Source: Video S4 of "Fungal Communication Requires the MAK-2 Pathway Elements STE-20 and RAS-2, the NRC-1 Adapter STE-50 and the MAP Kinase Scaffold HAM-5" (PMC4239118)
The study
The authors look for proteins that work with the MAK-2 MAP kinase cascade in the filamentous fungus Neurospora crassa, where genetically identical germinating spores (germlings) can signal to each other, grow towards each other and fuse. They combine affinity purification and mass spectrometry with interaction tests, mutant analysis and live imaging of tagged proteins.

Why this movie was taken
It is part of the description of where HAM-5 is found in living germlings. The gene ham-5 was first found in a screen for mutants that fail to undergo cell fusion. HAM-5 is tagged with GFP (green) and histone H1 with RFP (red, marks nuclei). Single panel with both channels merged, showing two germlings. Spinning disc confocal time-lapse, 63x water objective, one frame about every 20 s; the printed clock runs from 0 to about 33 min 20 s. No scale bar. The strain background is not stated for this movie.

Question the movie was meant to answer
Where is HAM-5 within communicating germlings over time, and how does its position relate to the nuclei?

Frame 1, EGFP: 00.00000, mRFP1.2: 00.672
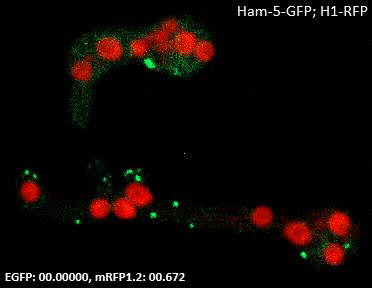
Two multinucleate Neurospora germlings are filmed before contact, and they appear to be growing toward each other. In this species, genetically identical germlings signal through a still unidentified attractant, and the MAK-2 cascade (NRC-1, MEK-2, MAK-2) is needed to sense it and steer the tips. In other work, MAK-2 and the protein SO take turns at the two facing tips every several minutes, as if the cells alternate between sending and receiving. HAM-5 is needed for fusion, so the movie asks whether it joins this rhythm and whether it enters nuclei.

The upper germling has bent its tube toward its neighbour. HAM-5-GFP is diffuse in that tip, with no bright cluster there, while one large focus lies at the edge of the cell body, far from the tip. The lower germling carries HAM-5 puncta in its upward-facing end and in a bulge beside a nucleus. Between them, a faint protrusion with weak HAM-5 near its edge lies almost opposite the upper tip and is the likeliest partner. Other puncta are scattered along the tube.

H1-RFP nuclei show no obvious HAM-5 enrichment; puncta sit beside them. The facing tips may be in different phases, but one frame cannot show alternation.

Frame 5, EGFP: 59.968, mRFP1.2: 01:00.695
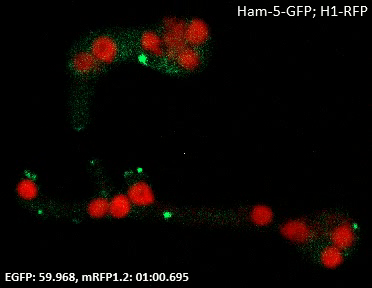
HAM-5 is beginning to gather at the apex of the upper germling. The tip was evenly diffuse at first, then carried a faint HAM-5 crescent at about 40 s that is still there at 60 s. The cap sits on the side facing the neighbour, where a MAK-2 signalling complex would be expected to assemble. Diffuse cytosolic HAM-5 probably supplies it, since the large focus by the cell body stays near its original place. The opposing protrusion of the lower germling now has a small apical punctum too, but it is seen at only one time point. Both tips therefore carry weak signal, and no alternation is evident yet.

The lower germling may already be starting to lose assembled HAM-5. The foci at the base of its facing protrusion are gone by 40 s, and its spore body goes from several foci to one, while those at the upturned end and in the bulge beside a nucleus largely persist. Puncta in the tube change position within 20 s. Two of them come close, then one larger spot remains, so they may have merged or one may have left focus. Nuclei shift and still show no HAM-5 enrichment.

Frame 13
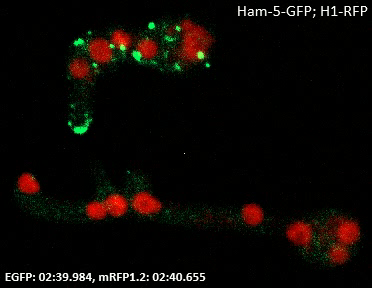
The two germlings are now in opposite HAM-5 states: it is assembling in the upper cell and dispersing in the lower one. In the upper germling, the faint apical crescent has become a bright cap by 1:40, then spreads up the flanks of the tip. Puncta also form throughout its cell body as the diffuse haze thins, while the old large focus persists. This supports recruitment from the cytosol, and under two minutes is probably too fast for new synthesis alone.

In the lower germling, puncta fade at the upturned end, both bulges, the tube and the spore body, leaving mostly diffuse HAM-5. Dispersal therefore looks cell-wide, and the small apical punctum noted earlier was probably a remnant rather than new gathering. The larger tube spot is two smaller puncta again at 1:20, so close approach need not mean merging. This is the first sign of alternation, but only half a cycle; a return swing is needed.

Some puncta now overlap nuclei, but may lie above or below them; the nuclei do not fill with HAM-5.

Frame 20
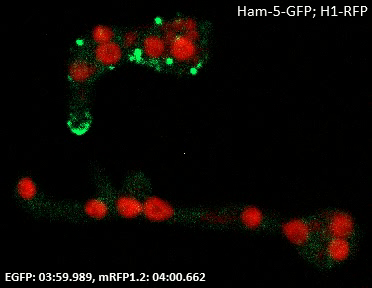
The upper germling is holding its HAM-5 at the tip instead of releasing it, so this phase has a plateau: the bright cap seen by 1:40 is still there at 4:00. The cap has changed from a thick apical patch to a thinner, more continuous arc hugging the cell edge and flanks, with small puncta just behind it. HAM-5 is probably bound at or near the plasma membrane, where a signalling complex could act on tip steering, although the tip barely advances over these 80 s.

The lower germling stays in the opposite state, with diffuse HAM-5 in both protrusions and the last faint punctum gone. The return swing has not begun.

In the upper cell body, the old large focus is joined by neighbouring puncta into an irregular cluster. A punctum overlying a nucleus for several time points reaches that nucleus's edge by 3:40, and by 4:00 none sits brightly over it. This favours a cytoplasmic punctum above or below the nucleus.

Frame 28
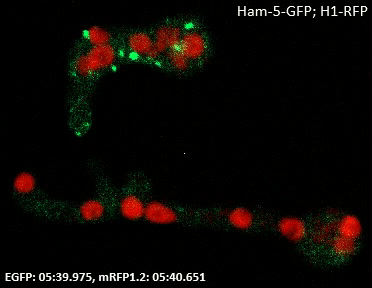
The upper germling is now releasing HAM-5 from its tip, ending an occupancy of roughly five minutes that began at about 40 s. The cap breaks up rather than fading evenly: the arc is patchy by 4:40, reduced to two clusters by 5:00, and only small puncta remain at 5:40. Diffuse HAM-5 becomes more evident in the tube behind, so the complex is probably coming apart and returning protein to the cytosol. Bleaching alone is unlikely, because bright foci persist in the same cell body. What triggers release is not shown; negative feedback from MAK-2 signalling is one guess.

Cell-body puncta become fewer but several remain bright, so they turn over more slowly than the cap.

The lower germling is still diffuse, so both tips are low together. If the cells alternate, a gap separates their turns.

Nuclei shift and crowd together at the bend of the upper cell without filling with HAM-5.

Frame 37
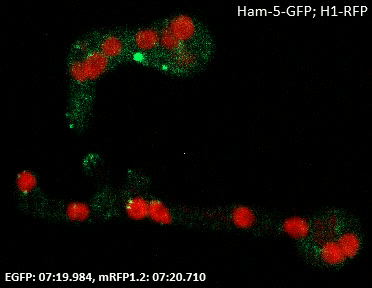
The return swing has begun: the lower germling is recruiting HAM-5 to its protrusion facing the upper tip, while the upper germling finishes clearing its own. The protrusion's apex has a faint HAM-5 rim by 6:40, which becomes a brighter, granular cap by 7:20. Some of this could be the apex moving into focus, but by 7:20 puncta also reappear beside several nuclei and at the tip of the neighbouring bulge, so assembly again looks cell-wide. The upper tip still has one punctum at 6:40, reduced to a small flank spot by 7:20, so the gap between turns is short. This strengthens the case for alternation, with the two onsets about six minutes apart.

Most upper cell-body puncta disappear by 7:20, trailing the cap, and leave diffuse HAM-5. The old large focus persists and is probably a separate, slowly exchanging pool.

The new puncta in the lower germling lie mainly at nuclear edges, and the nuclei still do not fill with HAM-5.

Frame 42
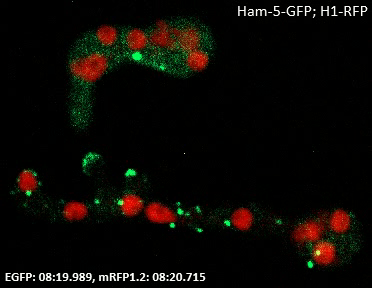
The exchange of HAM-5 states is now complete: the lower germling holds the assembled protein, and the upper one is diffuse throughout its tube, its last flank spot gone by 8:00. The lower protrusion's cap has brightened into a crescent along the edge facing the upper tip, so this movie now shows both halves of an alternation, though not yet a repeated cycle.

Assembly runs through the whole lower cell. Faint puncta near nuclei and in the spore body at 7:40 give way to brighter, discrete foci along the tube by 8:00 to 8:20, probably by recruiting cytosolic HAM-5, perhaps also by merging. The neighbouring bulge, which lies off the direct axis, also gains a bright apical cluster, so a cell-wide switch seems to set the timing, while tip-local cues probably determine where caps form.

In the upper cell, the old large focus persists through the change, as expected for a separate pool. One punctum overlies a spore-body nucleus at 8:20, but no nucleus fills with HAM-5.

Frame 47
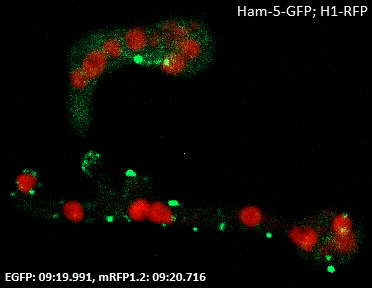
The lower germling is still in its assembled phase, about 2 min 40 s after its cap first appeared, while the upper tip stays diffuse. The cap on the facing protrusion is changing from a crescent into separate puncta along the cell edge by 9:20. The upper cell's cap also became patchy before release, so this may be early disassembly, but the signal has not clearly fallen. The neighbouring bulge keeps one compact, bright cluster, so the two apical sites organise HAM-5 differently within the same cell-wide phase.

Tube puncta are mobile, probably carried by cytoplasmic flow or motors. Two beside the paired nuclei at 9:00 give way to one elongated focus at 9:20, consistent with merging.

In the upper cell body, a small punctum near the old focus brightens although the tip is empty, so this pool does not follow the tip rhythm. A nucleus moves to overlap that punctum by 9:20, and puncta over a lower spore-body nucleus at 8:40 are gone from it by 9:00. Both fit overlap in depth better than nuclear import.

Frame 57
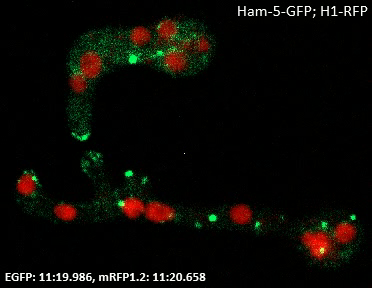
The upper germling is starting a second round of HAM-5 assembly, the repeat that the case for alternation lacked. Its tip is diffuse through 10:40, gains a faint apical rim at 11:00 and a bright crescent facing the partner at 11:20. The first onset was at about 40 s, so one cycle takes roughly ten minutes here.

That tip also moves toward its partner, by about a quarter to a third of a tube width over this interval, and most of the advance comes before the new cap forms. Visible apical HAM-5 therefore does not seem necessary while the tip extends, although a tip coming into focus could add to the apparent growth.

The lower protrusion is meanwhile losing its cap: the puncta thin out and dim, leaving a weakly granular, more diffuse apex. Unlike the previous handover, this one overlaps, so complete clearance of one tip is not required before the other recruits. Coupling through exchanged signals is likely, but the movie cannot exclude two independent oscillators.

Bright foci persist in the lower tube, spore body and neighbouring bulge, where the cluster resolves into two spots, so cap loss again precedes body clearance. Two tube puncta touch at 10:20, but two dimmer spots lie apart at 10:40, so contact need not mean merging.

In the upper cell body, the punctum that overlapped a nucleus lies beside it again, supporting overlap in depth.

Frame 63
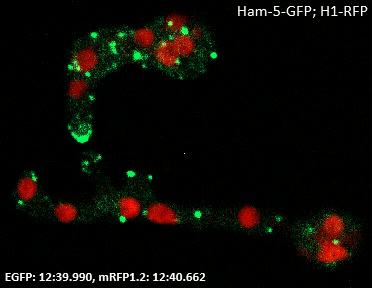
The upper germling is expanding its second round of HAM-5 assembly from the tip to the whole cell. Its apical crescent thickens through 11:40, and then between 11:40 and 12:00 puncta appear throughout the cell body as the diffuse haze thins, while granular HAM-5 spreads up the flanks of the tip. The tip therefore leads the body by about a minute, and because it also cleared first, the apex may set each phase, with a signal or altered HAM-5 state then spreading inward. This fits recruitment of existing cytosolic protein, as in the first round.

The lower germling is still winding down: its facing protrusion keeps only a few small edge puncta, and spore-body foci become sparse, but those in the tube and neighbouring bulge remain bright. Both cell bodies thus hold assembled HAM-5 together, so the alternation is sharper at the tips than across the cells.

A punctum overlying a lower spore-body nucleus at 11:20 is gone from it 20 s later, and no nucleus fills.

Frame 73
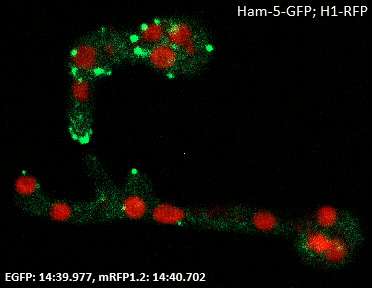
The two germlings are back in opposite HAM-5 states, with the lower one now dispersing throughout its cell. Its facing protrusion loses its last distinct cap puncta by 13:40, apart from weak specks at 14:00. Foci in the tube and spore body persist longer, then shrink or vanish by 14:40 as diffuse HAM-5 becomes clearer along the tube, so release again runs tip first, body later. One small apical spot remains in the neighbouring bulge, so dispersal is not quite uniform.

The upper tip keeps a bright cap through 14:00, then by 14:40 it breaks into an apical cluster and flank puncta, with more diffuse signal behind. This comes about 3 min 40 s after onset, close to the four minutes before the first cap became patchy, suggesting a reproducible occupancy time. Its body puncta become fewer and larger, probably by coalescing or by some growing while others dissolve.

A punctum overlying a lower spore-body nucleus at 13:40 sits at a nuclear edge at 14:00, again favouring overlap in depth.

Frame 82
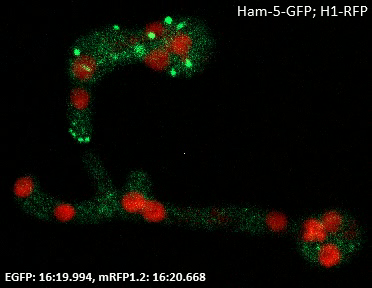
The upper germling is releasing its second cap while the lower one stays fully dispersed, so both tips are again heading toward a shared low. The apical cluster is still bright at 15:00, thins to small puncta by 15:20 to 15:40, and at 16:20 leaves only a row of tiny edge spots. This is about 5 min 20 s after onset, close to the first round, which supports a reproducible occupancy time.

Body foci again outlast the cap. The largest cluster, at the neck of the spore body, loosens into a dim granular patch by 16:20, probably by shedding HAM-5 into the cytosol, though loss of focus could contribute.

The lower germling loses its last bulge spot by 15:20, and its facing protrusion shows no new rim. A ten-minute cycle would predict one near 17:00.

Nuclei rearrange in the lower spore body while HAM-5 is diffuse there, so their movement does not require assembled puncta. A streak crosses the upper bend nucleus at 16:20 without filling it.

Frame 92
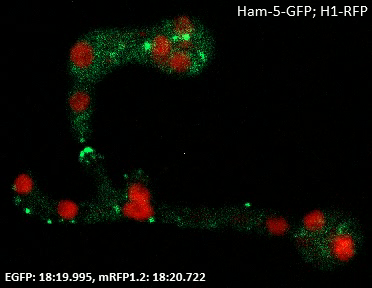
The lower germling has begun its second round of HAM-5 assembly, close to the 17:00 predicted from a ten-minute cycle. A small punctum marks the apex of its facing protrusion by 17:20, and a crescent is present from 17:40 and bright by 18:20. The first lower onset was near 6:40, so both germlings have now repeated at similar intervals, in opposite phase. The tip again leads: puncta are scarce in the lower tube until 18:00, then line the upturned end and tube edges by 18:20, while the spore body stays mostly diffuse.

The upper tip keeps one or two puncta until 18:00 and only a faint speck at 18:20, so the handover overlaps slightly. That tip has narrowed and almost meets the lower apex, but this does not show fusion.

Upper-body foci at the bend disappear, yet a bright focus at the neck of the spore body is back by 17:20. Focus or movement therefore may explain its earlier dimming better than shedding. The streak over the bend nucleus is gone by 16:40. Small puncta overlie that nucleus again at 17:20 and 17:40, then one sits at its edge at 18:00 and none remains at 18:20. The nucleus never fills, so overlap or contact at its surface remains the simplest reading.

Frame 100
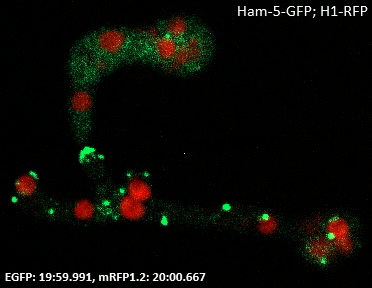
The lower germling is extending its second round of HAM-5 assembly from the tip to the spore body. Its facing cap thickens and brightens, while foci appear near the far-end tube nucleus by 18:40 and become bright in the spore body by 19:20. Assembly thus reaches the far end about two minutes after tip onset, which fits an inward-spreading signal or state change. By 20:00 the tube haze has thinned and fewer, larger foci remain, as expected if they draw on cytosolic HAM-5 and coalesce or compete for it.

The upper germling reaches its diffuse state: its tip is clear by 18:40, and its bright neck focus is gone by 19:00, leaving a small punctum among the nuclei. Unless it left focus, this weakens my earlier idea of a separate, slowly exchanging pool. The sharp HAM-5 difference across the near-touching tips gives no sign of cytoplasmic mixing.

The tube nucleus moves beneath a nearly stationary punctum, again favouring overlap or perinuclear contact; no nucleus fills.

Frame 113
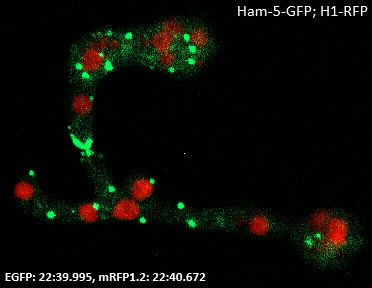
The upper germling has started a third round of HAM-5 assembly as the lower one gives up its cap, so the alternation continues although the tips now appear to touch. The lower cap holds through 20:40, turns patchy by 21:20 and leaves only specks at 22:40, while its protrusion gains diffuse HAM-5, as expected if the cap releases protein to the cytosol. Signal appears on the upper side of the contact at 21:20 to 21:40, when ownership is uncertain, and becomes a clear crescent around the upper apex by 22:40. The upper onset was last near 11:00, so the roughly ten-minute period is kept.

Puncta in the upper body are few until 22:00 and widespread by 22:40, so the tip leads again. Their near-complete loss and return further weaken the separate-pool idea.

In the lower cell, tube foci outlast the cap. The opposite tip states and absence of nuclear passage give no sign of cytoplasmic mixing. A punctum overlying a lower spore-body nucleus at 22:00 is gone by 22:40, and no nucleus fills.

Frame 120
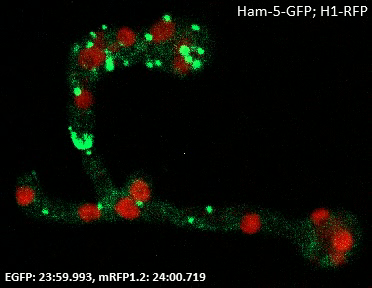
The upper germling is consolidating its third round of HAM-5 assembly while the lower one finishes dispersing, so contact has not stopped the rhythm. The upper cap, ragged at 22:40, fills in to a thick, U-shaped layer lining the tip by 23:40 and holds at 24:00. It stays at the contact with no visible tip advance, so HAM-5 could now be acting at the contact zone as well as in steering. Larger foci gather in the upper spore body from 23:20, probably by recruiting cytosolic HAM-5 and by clustering of mobile puncta.

The lower protrusion loses most of its specks by 23:20. One spot persists just beyond the upper cap, and which cell owns it is unclear. Spore-body foci are nearly gone by 23:00, while tube foci dwindle more slowly, so release is tip-first but uneven behind the tip.

A punctum over an upper spore-body nucleus at 23:00 is off it by 23:20, and no nucleus fills. Each cell still keeps its own HAM-5 state, giving no sign of fusion.

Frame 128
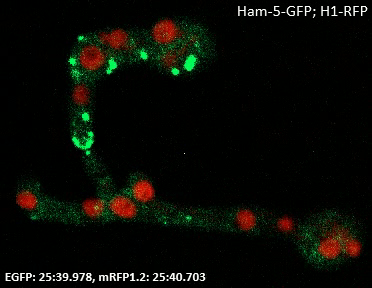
The upper germling is passing from a filled to a thinning cap, while the lower one completes its dispersal, so the cells remain in opposite HAM-5 states despite contact. The thick U at the upper apex is solid through 25:00, then hollows and by 25:40 is a narrower, partly broken arc along the cell edge. This is roughly four minutes after onset, when earlier caps also became patchy, so release has probably begun.

The upper body's many puncta give way to fewer foci, including one large elongated one in the spore body, probably by clustering, growth of some at others' expense, or partial dissolution. The spot just beyond the cap persists while the lower cell empties, which favours upper-cell or contact-site ownership.

In the lower germling, remaining tube foci dim to specks. A small nucleus moves from its spore body into the tube, but none crosses the contact. Its last nuclear-edge punctum drifts over the nucleus and fades there without filling it, so overlap in depth remains the simplest reading.

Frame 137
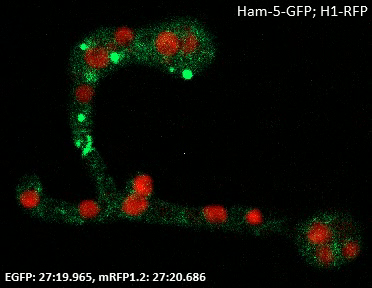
The upper germling is disassembling its third HAM-5 cap, but unevenly, with signal persisting longest where it meets its partner. The arc is in patches by 26:00, and by 26:40 most of it is a cluster on the contact side. The small spot just beyond the cap is no longer separate by 26:40 and may have joined this cluster, fitting upper-cell or contact-site ownership. At a similar age, earlier caps were down to small edge spots. By 27:20 the bright signal lengthens across the junction toward the lower protrusion, and the part on that side grows while the upper part shrinks. It could therefore be an upper remnant held at the contact or the first sign of a new lower cap; the two cannot be separated yet.

Upper-body foci become fewer as diffuse HAM-5 rises, consistent with return to the cytosol. In the spore body, the elongated focus and a neighbouring punctum join by 26:00, and one round focus remains by 26:40, suggesting coalescence and compaction or partial loss.

The lower germling is still largely diffuse away from the contact; its previous interval predicts a new cap near 28:00. Two of its nuclei travel along the tube toward the contact region, but none crosses, and no nucleus fills with HAM-5.

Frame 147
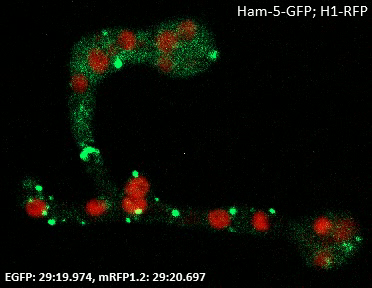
The lower germling has begun a third round of HAM-5 assembly, so the opposite-phase rhythm survives contact. Signal on its side of the junction was already rising around 27:00 to 27:20. An irregular cluster at 27:40 becomes an inverted V by 28:00, then an arch by 28:40 to 29:20 as the upper-side signal drops away. It curves over the lower protrusion's apex, as a lower-cell cap should. With the previous lower onset near 17:00 to 17:20, the interval is again about ten to eleven minutes.

Faint puncta appear in the lower tube by 27:40, multiply by 28:20 and reach the spore body around 28:40 to 29:00, while the diffuse haze thins. This again fits cytosolic HAM-5 being drawn into assemblies, with the region near the contact ahead of the distant spore body.

The upper tip clears its puncta by 29:00 and its tube becomes diffuse, while a few body foci linger. These contrasting states show no sign of cytoplasmic mixing, and no nucleus crosses. Puncta over lower nuclei shift or disappear between time points without filling them.

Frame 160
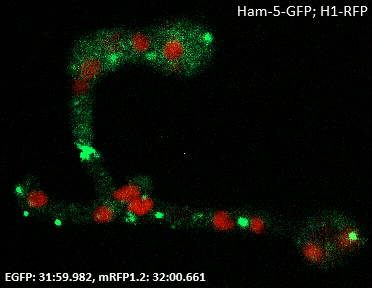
The lower germling is holding its third HAM-5 cap at the contact, and this time there is no sign of release about four to five minutes after onset, when earlier caps had begun to break up. The arch over the protrusion stays compact through 31:00 and does not shrink afterwards. By 32:00 its outline is ragged, with a limb reaching toward the upper cell. The upper tip was last recruiting near 21:40 and is due again about now, so this limb may be the start of its new rim rather than decay of the lower cap. A similar mixed shape marked the previous upper onset at the junction. Contact may now be prolonging the lower cap.

The upper tube remains diffuse. Its bright focus at the inner bend loosens into dim patches by 31:00, while a spot at the spore-body edge persists.

In the lower tube, three puncta between two nuclei at 31:00 stack together by 31:40 and leave one larger focus at 32:00, the clearest sign yet of coalescence. Foci over the neighbouring nucleus at 30:40 are off it by 31:00. One now overlies a spore-body nucleus without filling it. No nucleus crosses the contact, and the cells' HAM-5 states still differ, so there is no sign of fusion.

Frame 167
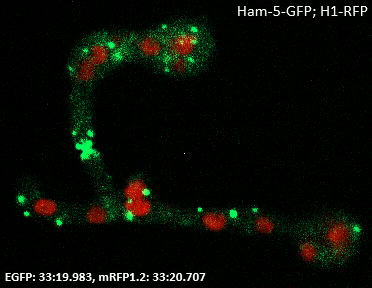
The upper germling is starting a fourth round of HAM-5 assembly, about ten and a half minutes after its third. HAM-5 expands on the upper side of the junction between 32:00 and 32:20 and keeps growing to 33:20, with small puncta in the tube just behind it and two flanking the tip at the end. Puncta then spread through the bend and spore body from 32:40 to 33:20, so the tip again leads the body. The HAM-5 on the lower side does not shrink while this happens. The bright contact mass is therefore probably an upper cap added to a lower cap that has not been released, the longest overlap of the two so far, although membranes are not marked and ownership of each part is inferred from position. HAM-5 may be held at the contact once both tips are pressed together.

The lower germling still holds tube foci, in keeping with its retained cap. The apparently coalesced focus looks granular at 32:20 and compact again at 32:40, so focus or movement may have contributed to that merger.

The punctum over the lower spore-body nucleus moves off it to the cell edge, and no nucleus fills. HAM-5 therefore cycles between cytosol, mobile puncta and facing tips, without visible nuclear accumulation. No nucleus crosses the contact, so fusion is not shown.

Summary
HAM-5 cycles between diffuse cytosol, mobile puncta and caps at the facing tips, and the two germlings do so in opposite phase. The upper tip begins assembling HAM-5 near 0:40, 11:00, 21:40 and 32:20. The lower protrusion begins near 6:40, 17:20 and 27:00–27:40. Each cell therefore repeats about every ten to eleven minutes, somewhat slower than the roughly eight-minute cycle reported for the MAK-2 complex (PMC4238974). Handovers have brief overlaps or gaps.

Before contact, a cap usually holds for about four minutes, turns patchy, then breaks up as diffuse HAM-5 rises. Assembly on this scale probably uses existing protein. The gap between the tips, about one tube width at first, closes during the first two cycles. The upper tip's clearest advance comes around 9:00–11:20, mostly while its HAM-5 is still diffuse.

Other work shows that HAM-5 binds and co-localises with NRC-1, MEK-2 and MAK-2 and behaves as their scaffold (PMC4238974), so these caps probably mark that complex; MAK-2 is not imaged here. The tips appear to touch by about 21:20, yet the rhythm continues. At the end both sides of the contact hold HAM-5 together. No nucleus crosses and the cell bodies keep different HAM-5 states until late, so fusion is not shown.

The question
The movie answers the location question clearly and the nuclear question partly. HAM-5 occupies facing tips in turn: the upper tip holds a cap at 14:40 and 24:00 while the lower protrusion is diffuse, and a lower cap forms at 7:20 as the upper tip clears. At 33:20 the contact mass probably combines caps of both cells.

HAM-5 puncta often lie beside nuclei or overlap them, but they move off within a few time points and no nucleus visibly fills. Diffuse HAM-5 over upper-cell nuclei averages roughly three quarters of that in nearby cytoplasm; over lower-cell nuclei it is about equal, so a low nuclear level cannot be excluded there from one optical plane. A companion recording of HAM-5-GFP alone shows round dark areas of nuclear size in the diffuse phase, and published germlings and a heterokaryon with a nuclear marker show nuclei devoid of HAM-5 (PMC4238974). Together this favours a cytoplasmic location. Z-stacks and a nuclear-export block would help.

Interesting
1. HAM-5 assembly starts at the tip, reaches the nearby cell body within about a minute and the distant lower spore body one to two minutes after onset. Release often follows the same order, but in the upper cell's third round body foci fall as early as the cap. The apex may trigger a spreading change in HAM-5. Phosphorylation is a candidate, because HAM-5 puncta remain but do not oscillate without MAK-2 (PMC4238974). Confidence is moderate for the order of assembly and low for the mechanism. Kymographs, FRAP and acute inhibition of an analogue-sensitive MAK-2 would test it.

2. The lower germling's off-axis bulge gains HAM-5 in step with its facing protrusion (8:20) and keeps a spot at 14:40. A cell-wide clock may serve several competing sites. In other work, EOP-1, a partner of SO, oscillates in single germlings and at several tips of a merged unit in phase (PMC13075794). Confidence is moderate for one cell; compare multi-tipped germlings with and without partners, or with partners placed by micromanipulation.

3. Alternation persists for over ten minutes after apparent contact, but the last lower cap is not released when the upper one begins. Touch alone may not stop signalling, and the contact may come to hold HAM-5. In the companion HAM-5-GFP recording the two cells also keep alternating after contact, and a bright contact band lasts until it disappears near 50 min. Other work reports HAM-5 at the contact until the cytoplasms mix (PMC4238974). Confidence is moderate, because membranes are unlabelled here. A membrane dye and cytoplasmic-mixing reporter would time fusion; shifting one cell's phase by local MAK-2 inhibition would test whether the oscillators are coupled.

